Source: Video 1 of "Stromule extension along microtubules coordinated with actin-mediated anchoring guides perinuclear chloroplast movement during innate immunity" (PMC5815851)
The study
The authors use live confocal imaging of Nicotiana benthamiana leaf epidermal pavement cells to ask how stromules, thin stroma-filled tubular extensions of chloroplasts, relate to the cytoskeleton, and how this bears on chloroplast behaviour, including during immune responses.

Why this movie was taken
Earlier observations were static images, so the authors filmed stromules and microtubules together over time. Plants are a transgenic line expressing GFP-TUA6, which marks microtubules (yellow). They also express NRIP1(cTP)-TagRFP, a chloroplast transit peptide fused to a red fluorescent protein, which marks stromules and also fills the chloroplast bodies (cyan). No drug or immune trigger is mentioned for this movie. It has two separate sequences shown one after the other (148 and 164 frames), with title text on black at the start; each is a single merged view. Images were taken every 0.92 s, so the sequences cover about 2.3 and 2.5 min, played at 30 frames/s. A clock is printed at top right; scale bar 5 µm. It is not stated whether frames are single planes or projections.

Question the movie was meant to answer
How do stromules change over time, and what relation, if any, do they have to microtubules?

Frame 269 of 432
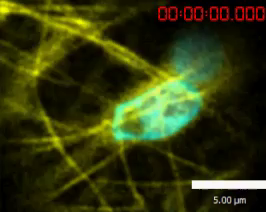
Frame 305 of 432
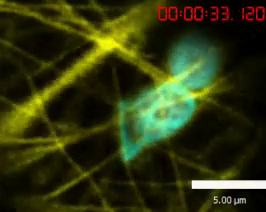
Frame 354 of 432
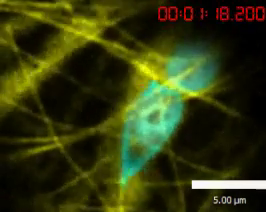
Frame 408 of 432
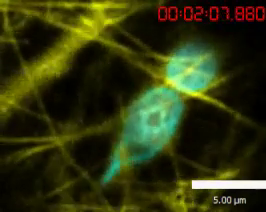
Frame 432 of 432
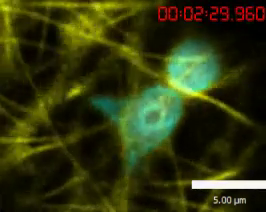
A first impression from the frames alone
The filament disappears just before the chloroplast corner it was meeting collapses. The frames show a faint GFP-TUA6 filament running straight on from the sharpened upper corner (frames 305-321). By frame 333 the filament is gone and the corner is blunt. The earlier close reading put filament loss about 2 s before the collapse, and the lower beak persisted. Cortical microtubules are known to shrink rapidly. The inference is that the corner was held by, or riding on, a dynamic microtubule, so microtubule catastrophe would release it. If that is general, stromule lifetime may be set partly by microtubule turnover. Against it: this happened once, and the filament could have left the focal plane.

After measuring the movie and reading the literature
Chloroplast corner collapses after its microtubule shrinks
In one event in an untreated leaf cell, a thin tubulin filament grew past a chloroplast, the chloroplast edge crept out along it into a point, and the point collapsed one to two frames after the rapidly shrinking filament end reached it; whether the loss caused the collapse is untested.

The tests that would settle cause (z-stacks, a plus-end marker, ER and actin markers, many retractions against shifted controls) cannot be run on these files. The one test of generality that could be run, a second retraction in the same movie, came out against it. What follows is one event.

A chloroplast in an untreated Nicotiana benthamiana leaf cell draws out two corners along a line of tubulin. The first reader noticed that the filament beyond the upper corner vanished just before that corner collapsed. The observation holds.

A kymograph along the filament shows the life history expected of a dynamic microtubule. From frame 273 its upper end grows past the chloroplast rim at about 6 µm/min. Later, from about frame 300, the stroma edge creeps out along it at just under 2 µm/min. At frame 327 the filament starts to shorten from that same end: 21, 31, then 42.5 px along the line in successive frames, while the remaining part keeps its contrast. The corner is still extended at 46-47 px in frames 329-330. In frame 331 it gives way, and by frame 334 it is at about 62 px. Nearby structures stay equally sharp. Loss from one end argues against a focal shift, and loss ahead of a stationary corner argues against the chloroplast dragging the filament away. By eye the other beak persists; my numerical readout of it was capped and is withdrawn.

The best reading is that this corner was supported by a microtubule and released by its catastrophe, at about 0.55. The order is seen; attachment and cause are untested. ER and actin are unmarked. A streaming body comes near around frames 330-335, after shrinkage had started. A filament-like signal later reappears on the same line without the corner clearly returning.

That microtubule turnover sets stromule lifetime is not supported: 1 of 2 scored retractions followed filament loss. In sequence 1 a stromule retracts with a filament still ahead of its tip. The four other movies opened are too slow to order events.

The source paper's Fig 1B kymograph is of this very chloroplast, but stops just as the upper edge begins to fall, and does not resolve the filament. Fig 3A and the text report microtubule and stromule shortening together under drugs over minutes. Protrusions that retract when their microtubule depolymerizes are known in vitro, and ER-contact breakage has been proposed for stromules. What is left as new is a single undrugged, time-resolved case of a known kind.

The figure's time axis and the sequence 1 clock suggest the interval may be about 1.84 s, which would halve all rates but leave the order unchanged.

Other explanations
(a) Filament left the focal plane: about 0.07. Against: loss travels from one end while the rest keeps its contrast, and neighbours stay sharp. A progressively tilting filament cannot be excluded without z.
(b) Coincidence, with the corner released by an ER contact or actin anchor: about 0.25. For: in sequence 1 the tip retreats from 32 to 80 px while the ridge ahead stays at 10-24, against 2.2 at frame 176; ER and actin are unmarked; another group attributes a rapid stromule retraction to breakage of an ER contact. Against: the order and the place match here.
(c) Push by streaming cytoplasm: about 0.1. For: a bright body enters at lower left by about frame 330 and a strand sweeps past the rim from about frame 335. Against: it is several µm away when collapse begins at frame 331, and the filament had been shrinking since 327.
(d) Reverse causation, the retracting corner dragging the filament: below 0.03. The far end shortens while the corner is still extended.
(e) Colour crosstalk or compression: below 0.03 for frames 326-329, where the filament lies on black ahead of the stroma; it does limit readings at the rim.
(f) Active inward pulling by the shrinking end rather than passive recoil: cannot be separated.

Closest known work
NEAREST: PMC5815851 (source, opened). Same: stromules ride microtubules, and drug-induced microtubule shortening goes with stromule retraction. Left as new: one event without drug, one filament, sub-2-s sampling, and the order of shrinkage then collapse.
PMC7090928 (opened in passages). In vitro, membrane protrusions on dynamic microtubules retract either because the microtubule depolymerized or because the membrane detached; shrinking ends can pull membrane tubes, and ER examples in cells are cited. Same mechanism class. Differs: vesicles and ER, not a plastid.
PMC10726010 (opened in passages). Quick stromule retraction attributed to a break in connection with ER. Same: loss of support precedes retraction. Differs: ER, not a microtubule.
PMC7606470 (abstract only). Plant kinesin ARK1 moves ER with growing microtubule ends.
PMC4739594 (abstract only). Stromules form in vitro from isolated chloroplasts.
PMC4188131 (abstract only). Review of dynamic instability in plant microtubules.
Erickson et al. 2018 (XopL, microtubules and stromules) appears in a reference list; not read, and could contain a closer case.

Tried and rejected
Generality, against the sequence 1 retraction: not upheld; caveat, the line search there was free to shift sideways (offset 11 to 18), so the filament ahead may not be the same one throughout. Lower beak as a quantitative control: withdrawn, because the readout is capped at row 179 by my mask; only the view by eye stands. Focus change: no step in four regions, frames 320-337. Cut or repeated frames: no jump or duplicate at frames 321-334. First blue-edge measure: too noisy, replaced by the maximum across the line at three thresholds, which agree. Automatic step fit in frames 306-310 and its 'late growth' fit (wrong sign, 17 µm/min): failed because the filament spans the window; the same fit also fails at frame 333; discarded. Videos 2 (about 8 s) and 9 (24.5 s): retractions seen, order not resolvable; videos 3 and 5 are slower.

